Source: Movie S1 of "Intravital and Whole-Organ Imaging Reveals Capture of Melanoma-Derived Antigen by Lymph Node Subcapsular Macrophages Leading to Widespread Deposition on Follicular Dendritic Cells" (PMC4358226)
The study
The authors inject B16.F10 melanoma cells making a cytoplasmic red fluorescent fusion protein (tdTomato, "tdTom") into the mouse footpad. They use tdTom as a stand-in for tumour-derived antigen and image the lymph nodes that drain the tumour.

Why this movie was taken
It is part of the basic description of tdTom signal in the draining node. The popliteal lymph node of a live, anaesthetised C57BL/6 mouse was filmed by two-photon microscopy about 30 days after tumour injection. Fluorescent anti-LYVE-1 antibody was injected into the footpad beforehand. Colours, per the opening title card: tdTom red; LYVE-1 green (lymphatic endothelial cells and some macrophages); autofluorescence cyan (used by the authors to identify macrophages). Overlap of red and green appears yellow. One panel, a 3D rendering with a reference grid; one grid unit is 30.1 µm. The clock shows minutes and seconds, and the last frame reads 20:00. The methods give one image stack every 20 s for 20 min.

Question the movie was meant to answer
Where does tdTom signal lie relative to LYVE-1 and autofluorescent structures, and does it move or change shape over time?

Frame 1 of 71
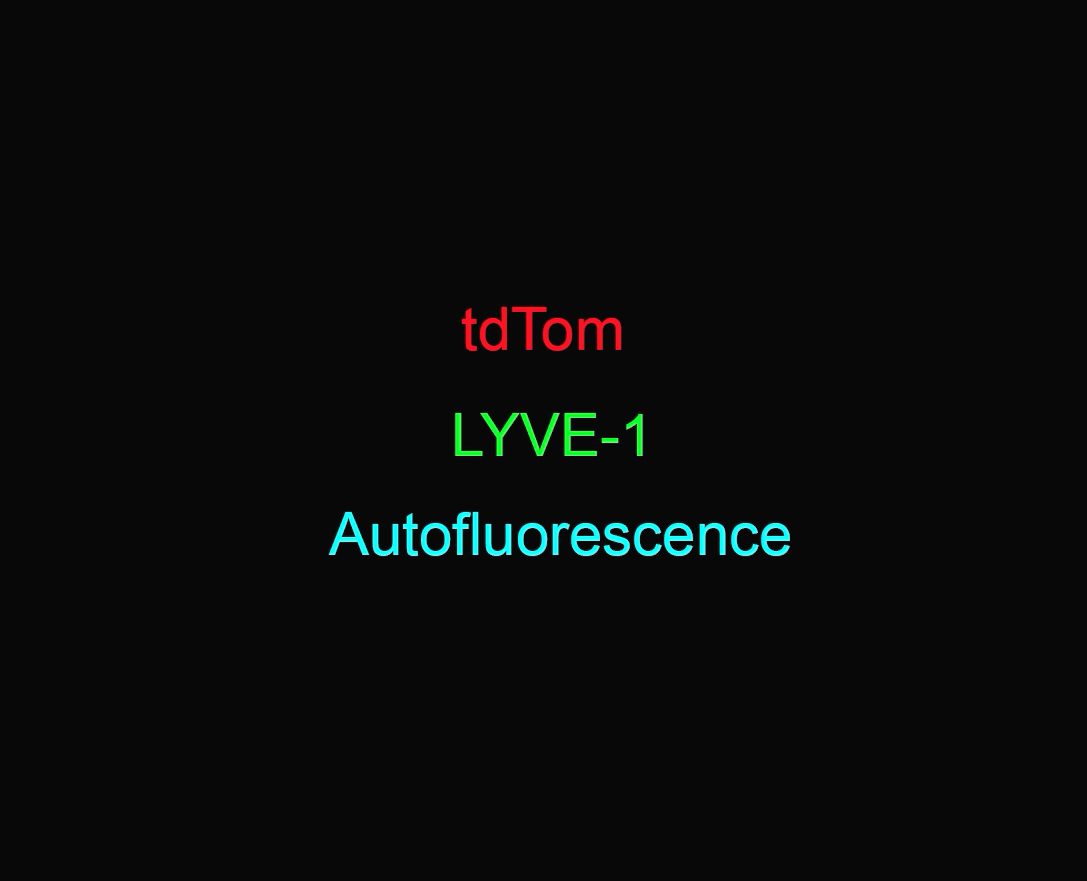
The popliteal lymph node filters lymph draining from the footpad, where the B16.F10 melanoma has been growing for about 30 days. Lymph enters through afferent vessels, spreads through the subcapsular sinus, and percolates through cortical and medullary sinuses toward the efferent vessel. Lymphatic endothelial cells line these channels, many carrying the hyaluronan receptor LYVE-1. Macrophages sit in and beside the sinuses, capturing particles and proteins; their undigested lysosomal material probably accounts for much of the autofluorescence used to identify them. In other work, tumour antigen reaches nodes as free protein, vesicles or cell debris, inside migrating dendritic cells, or within metastatic tumour cells.

Because only the melanoma makes tdTom, its signal in the node reports tumour-derived material, though not which route or carrier brought it. Location and behaviour should help separate the options: stationary signal in autofluorescent cells would favour capture by resident macrophages, signal along LYVE-1 structures would suggest sinus-associated material or endothelial uptake, and crawling cells would suggest a motile carrier. LYVE-1 alone cannot settle this, since some macrophages also express it.

The opening card only names the three signals; no tissue is visible yet, so the node's starting state remains unknown.

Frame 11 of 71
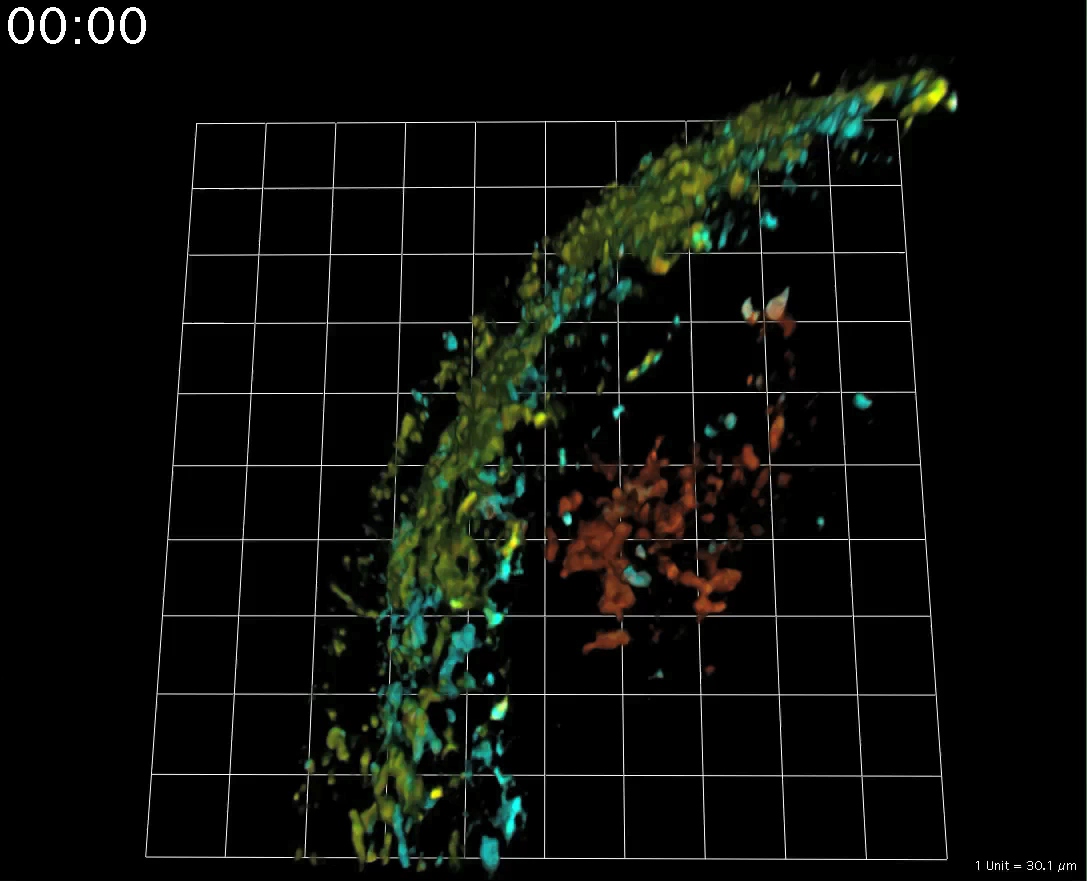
At the start of filming, tumour-derived tdTom is clear in one compartment of the node and doubtful in another. Deep to the curved outer rim, a patch roughly 100 µm across carries tdTom with almost no LYVE-1 and only scattered autofluorescent bodies. Its irregular, branching form is not what I expect of compact, rounded melanoma cells. It fits antigen held on a stromal network, perhaps follicular dendritic cells: B-cell follicles lie directly beneath the subcapsular sinus (PMC6413714), and in other work GFP from B16F10 tumours formed clusters in germinal centres of draining nodes (PMC8995528). Dendritic cells or unlabelled macrophages remain possible; whether the patch stays put or crawls will help.

The rim, probably the subcapsular sinus, is a nearly continuous LYVE-1 band with autofluorescent cells, presumably macrophages, along its inner edge. Signal in the tdTom channel follows LYVE-1 throughout the band, at nearly the same ratio in dim and bright parts, as spectral bleed-through would give. In a companion movie of this sinus, tdTom sits instead in sparse fragments within or beside macrophages. Antigen may well be present at the rim, but this overlap does not show it.

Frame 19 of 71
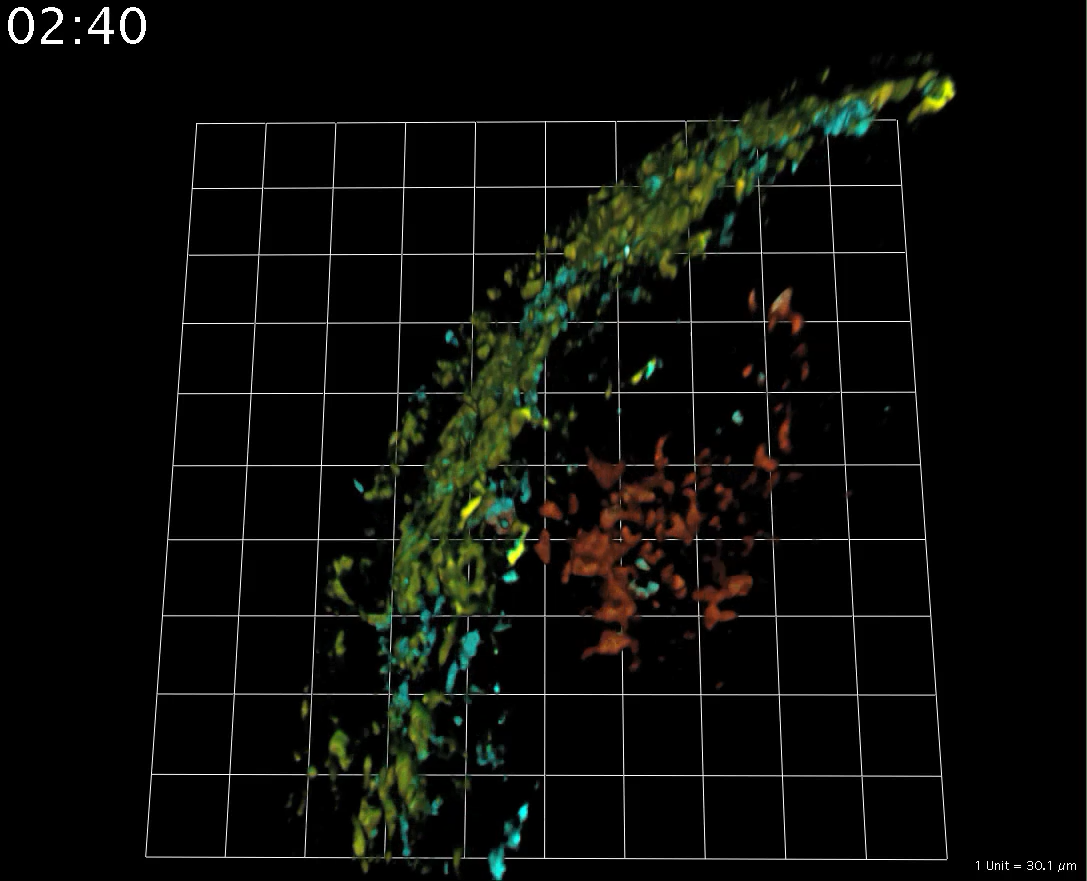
The deep tdTom material is staying where it is: over 2 min 40 s the patch shifts only about 3 µm, largely together with the rim, and its larger lobes remain recognisable. In other lymph node imaging, T cells average more than 10 µm per minute (PMC4865483), so a carrier moving that way could have covered most of a grid unit; no lobe does. This weakens the idea of freely migrating carriers and fits antigen held by anchored cells, such as follicular dendritic cells, although sessile macrophages or resident dendritic cells that only move their processes would look similar.

The lobes' outlines do change slightly, with a piece emerging at the patch's upper edge and the lower tip filling in. That could be processes flexing, but small autofluorescent bodies nearby also flicker in and out, and several along the inner rim fade together, so slight tissue movement in depth is as likely. The LYVE-1 band at the rim also holds its place, as expected of sinus lining and settled macrophages. At its inner edge, LYVE-1-positive cells or processes encircle a gap roughly 7 µm across, room for an unlabelled cell or a small lumen, and the ring stands out more clearly as the surrounding signal thins.

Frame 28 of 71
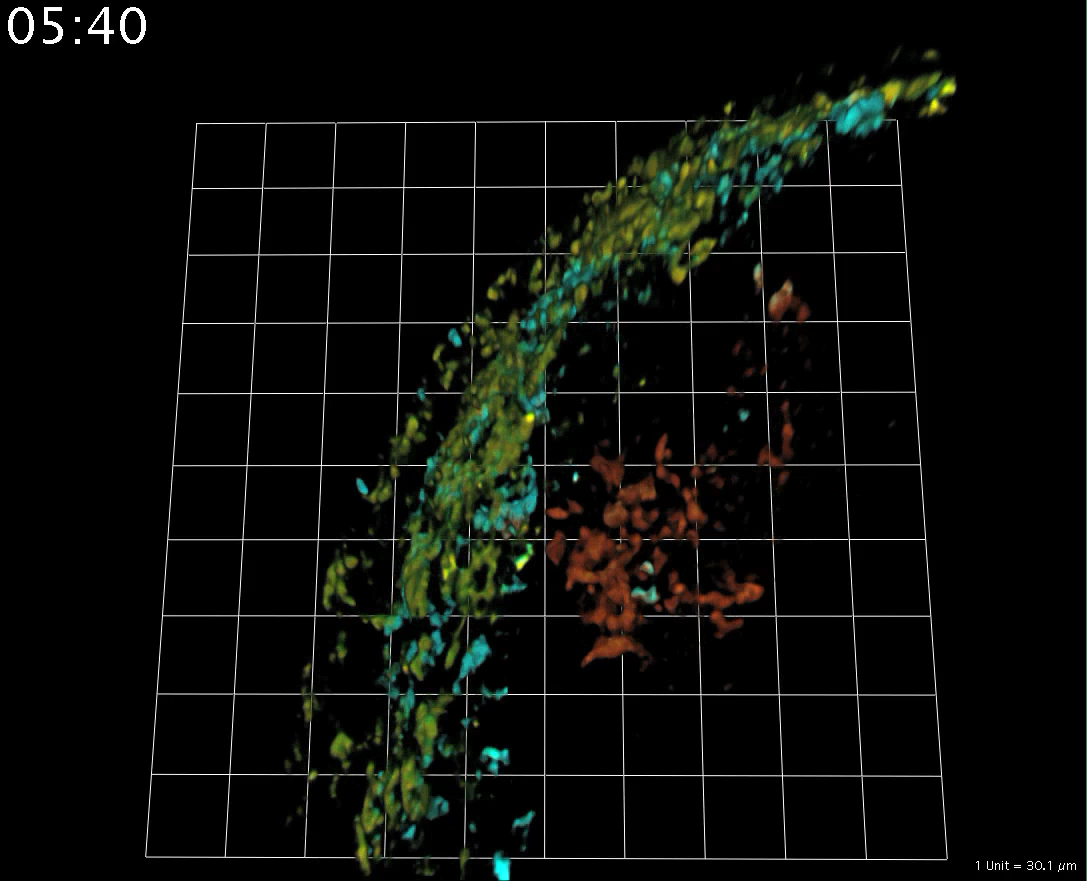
The node is still holding its deep tdTom in place: three minutes on, the main lobes have shifted by only a few micrometres, partly together, as gentle tissue drift would do. The arms, however, have been remodelled. The lowest lobe has broadened into a flat, pointed base, and the lobe farthest from the rim has stretched into a thinner arm that now almost joins the main mass, while outlying strands on that side have faded. A fixed body with slowly flexing processes fits anchored stroma, sessile macrophages or resident dendritic cells, so this does not yet separate them.

Autofluorescence has strengthened along the inner rim, most clearly in a cluster beside the patch. Macrophages could be shifting position, but the gain along much of the rim argues for a slightly different depth being sampled, which could also explain some of the arm changes. Where the rim meets the patch, tdTom and autofluorescence lie close together, yet no material is seen passing between them.

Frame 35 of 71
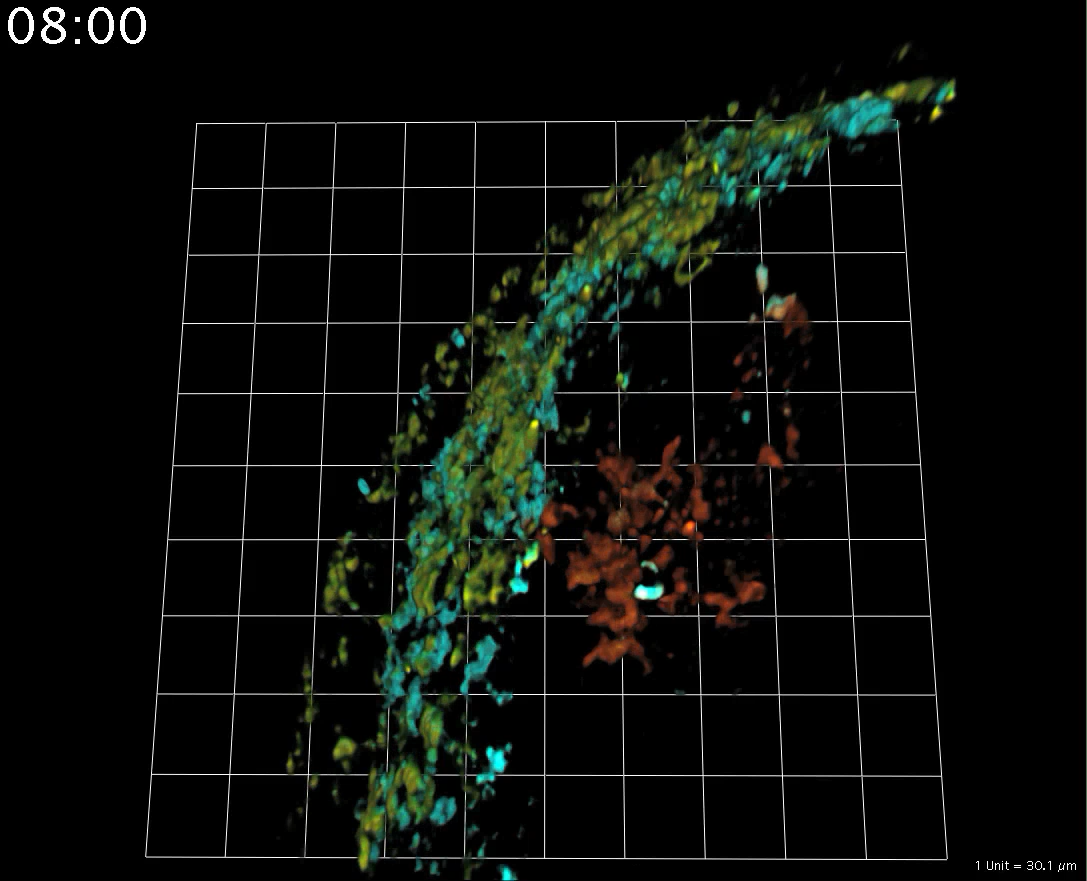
The tdTom-bearing network stays anchored while its edges keep changing. Over 2 min 20 s its main mass shifts by no more than a few micrometres. The far arm that had almost joined that mass is separated again, and the flat base has become narrower and more irregular. This reversal suggests local flexing of processes, or thin bridges moving in and out of the sampled depth, rather than a cell travelling outward. Lobes facing the rim now almost touch it, but no tdTom is seen crossing.

One strongly autofluorescent body inside the patch persists at the same spot, brightening and changing from separate beads to a curved, partly ring-like form. It is probably a resident macrophage rearranging its lysosomal contents or wrapping around something. If this is a follicle, a tingible-body macrophage is a reasonable guess. Most of the surrounding tdTom lacks comparable autofluorescence, which argues against such macrophages being its main holders, although dim ones could be missed. Autofluorescence also rises broadly along the rim, so a depth change still probably contributes.

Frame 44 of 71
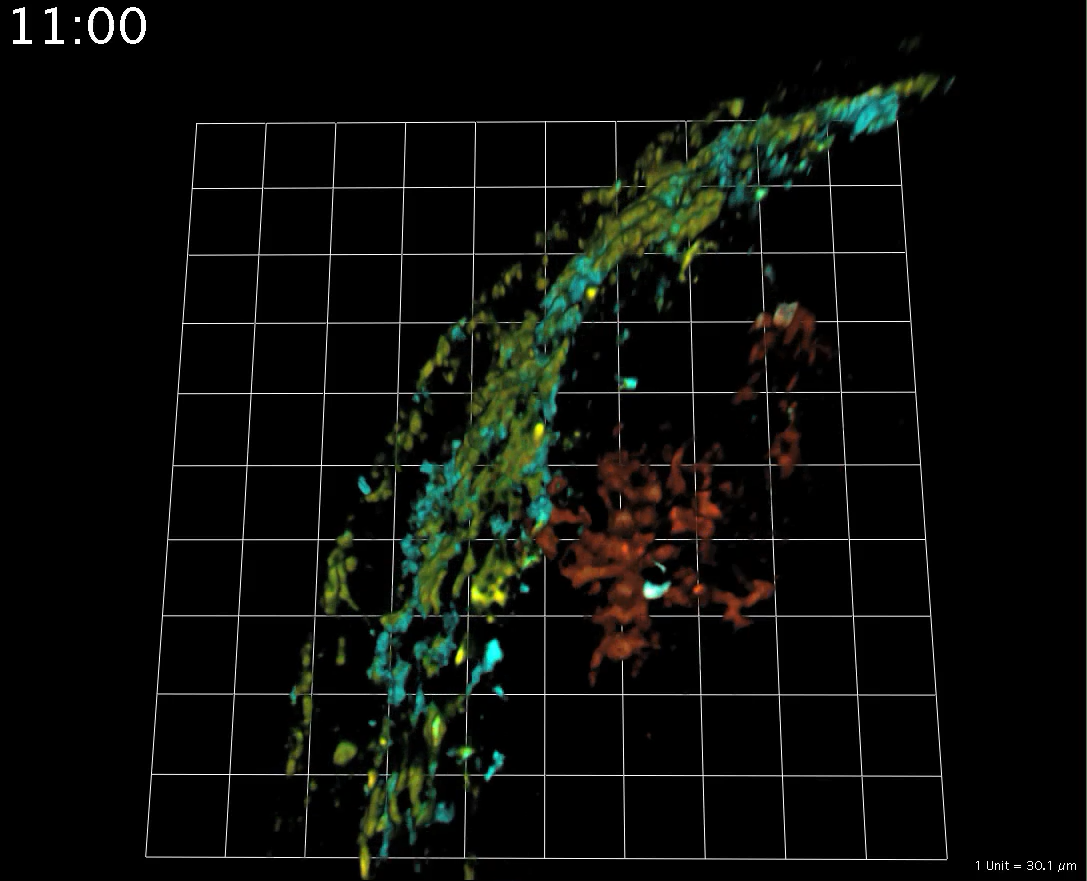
The deep tdTom network remains anchored through another three minutes, and its lobes now look more joined, forming a branched mesh with small dark gaps. Unlabelled cells could fill those gaps; in a companion movie of this study, labelled naive B cells crawl across such tdTom structures. The tdTom is also becoming uneven: beads about 4 µm across brighten in the lobes away from the rim, and a smaller one in the main mass, so the holding cells may be concentrating antigen locally, or brighter parts are tilting into the sampled depth. Outlying strands nearer the upper rim have regained tdTom; since autofluorescence along much of the inner rim fell meanwhile, a depth shift explains this better than new antigen arriving.

Lobes facing the rim now touch its autofluorescent cells in projection. Such contact could allow antigen hand-over, but no material is seen passing.

The autofluorescent body inside the patch lost its ring-like form, became a beaded bar, then a compact crescent with a thin arc, within a few micrometres of the same spot. That suggests a macrophage reshaping itself or moving its lysosomes, although tilting in depth could contribute. Surrounding tdTom neither gathers into it nor disappears. At the rim, the gap in the LYVE-1 ring nearly closes and its base brightens.

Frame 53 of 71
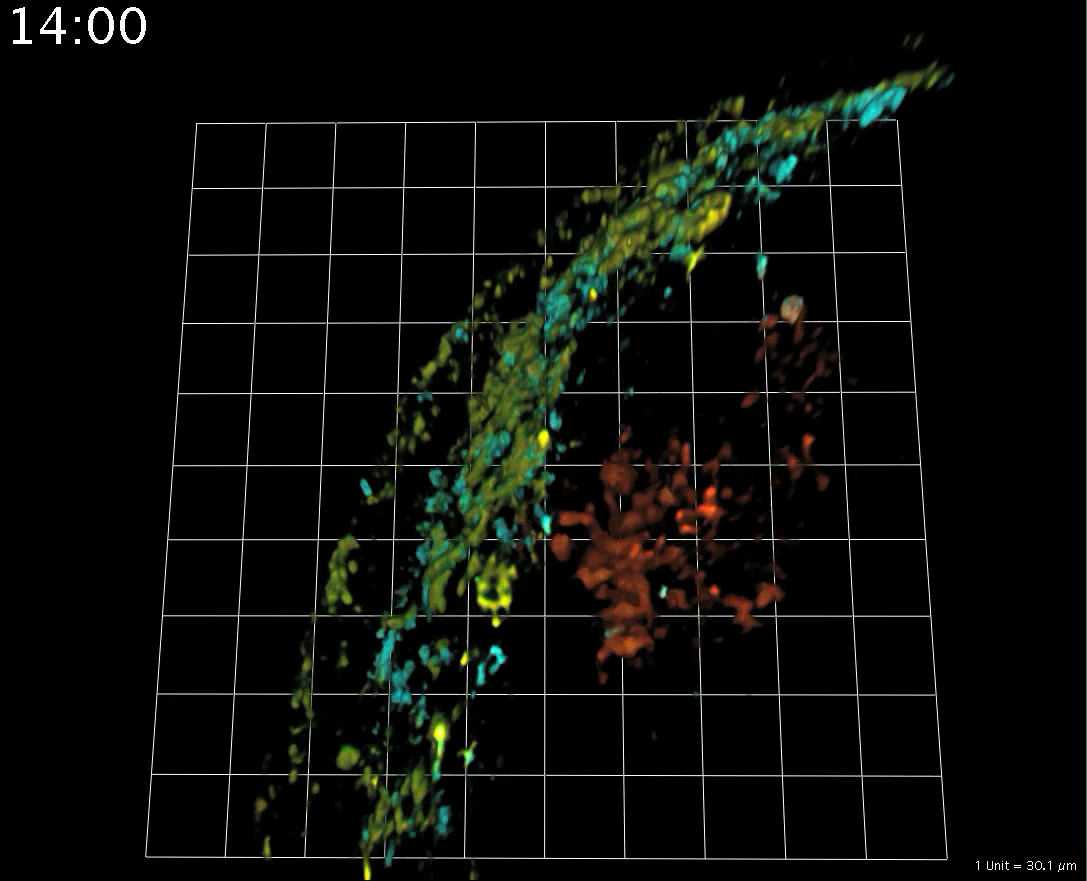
The deep network still holds its tdTom, and lobes on the side away from the rim brighten into a cluster roughly 8 µm across. The holding cells may be gathering antigen-bearing processes there, or a brighter part is coming into the sampled depth. Meanwhile the autofluorescent body within the network shrinks from a crescent about 10 µm across to a speck of a few micrometres, without leaving its place in the projection. The macrophage has probably withdrawn in depth or compacted its lysosomal material; general bleaching would not spare its neighbours. Movement in depth would be hidden, so it need not be sessile. The tdTom around it neither shrinks nor follows, further evidence that this cell is not the main holder.

The rim-facing lobes part from the rim's autofluorescent cells between 13:00 and 14:00, leaving a gap of about 3 µm; part of this is shared drift, and no antigen visibly passes between compartments. Outlying tdTom strands break up. At the rim's inner edge, the LYVE-1 ring, whose gap had almost closed, opens again into a ring roughly 15 µm across. A LYVE-1-positive macrophage spreading around an unlabelled cell or vacuole would look like this, as would a few neighbouring cells rearranging.

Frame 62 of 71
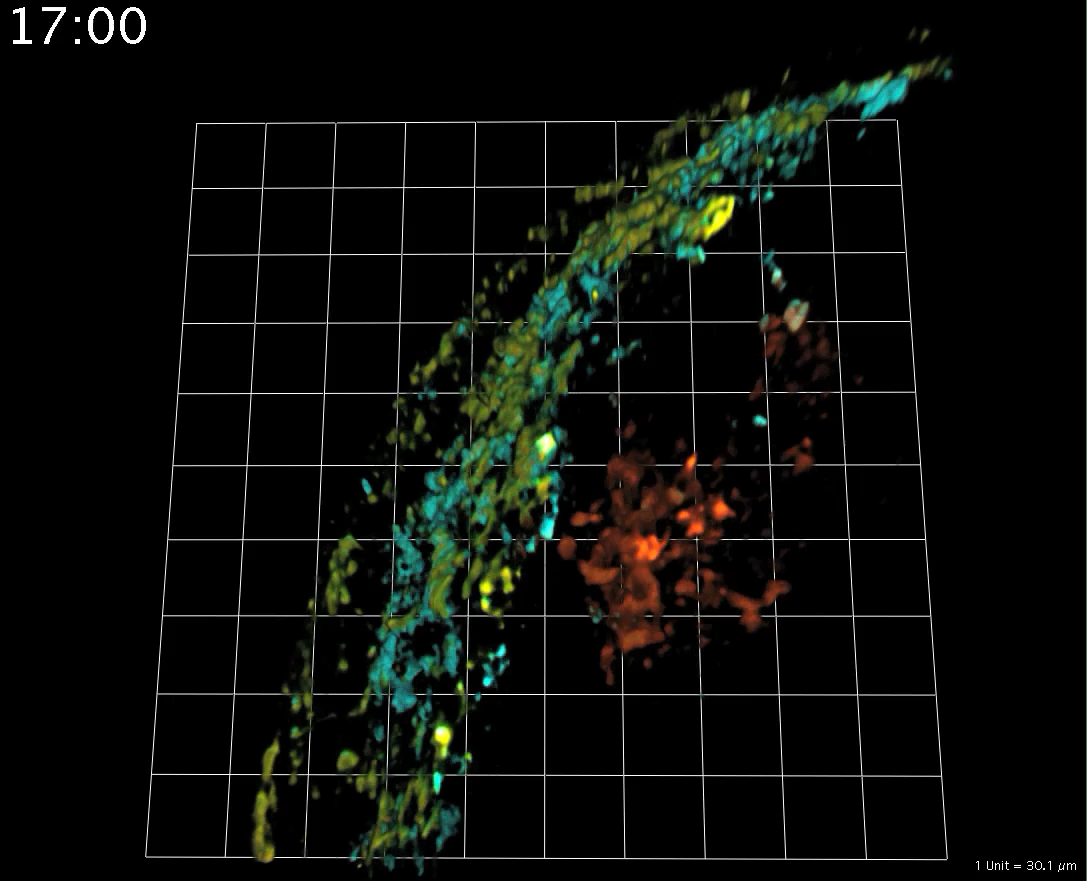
The deep network still holds its tdTom in place, but the signal is becoming less even. The lobes away from the rim are brightest first, at about 14:40 to 16:00, and stay bright though smaller at 17:00. From about 15:20 a second focus in the middle of the main mass grows, reaching about 11 µm across, and persists. No labelled cell is seen crawling in, so the holding cell has probably bunched a process or concentrated its antigen-bearing compartments there, or a brighter part has tilted into the sampled depth. The focus lies nearly 20 µm from the autofluorescent speck, which fades out, so that macrophage gives no sign of collecting the material.

At the rim, the LYVE-1 ring stays intact until about 16:20, its gap widening, then breaks into separate pieces. That favours a temporary arrangement of processes or cells over a stable vacuole. A nearby LYVE-1-positive body enlarges and gains autofluorescence, as a macrophage repositioning might, but autofluorescence rises along much of the rim. Outside the lower rim, a LYVE-1-positive strand previously seen as scattered specks thickens into a continuous piece. Lymphatic lining is unlikely to grow so fast, so this too points to depth drift.

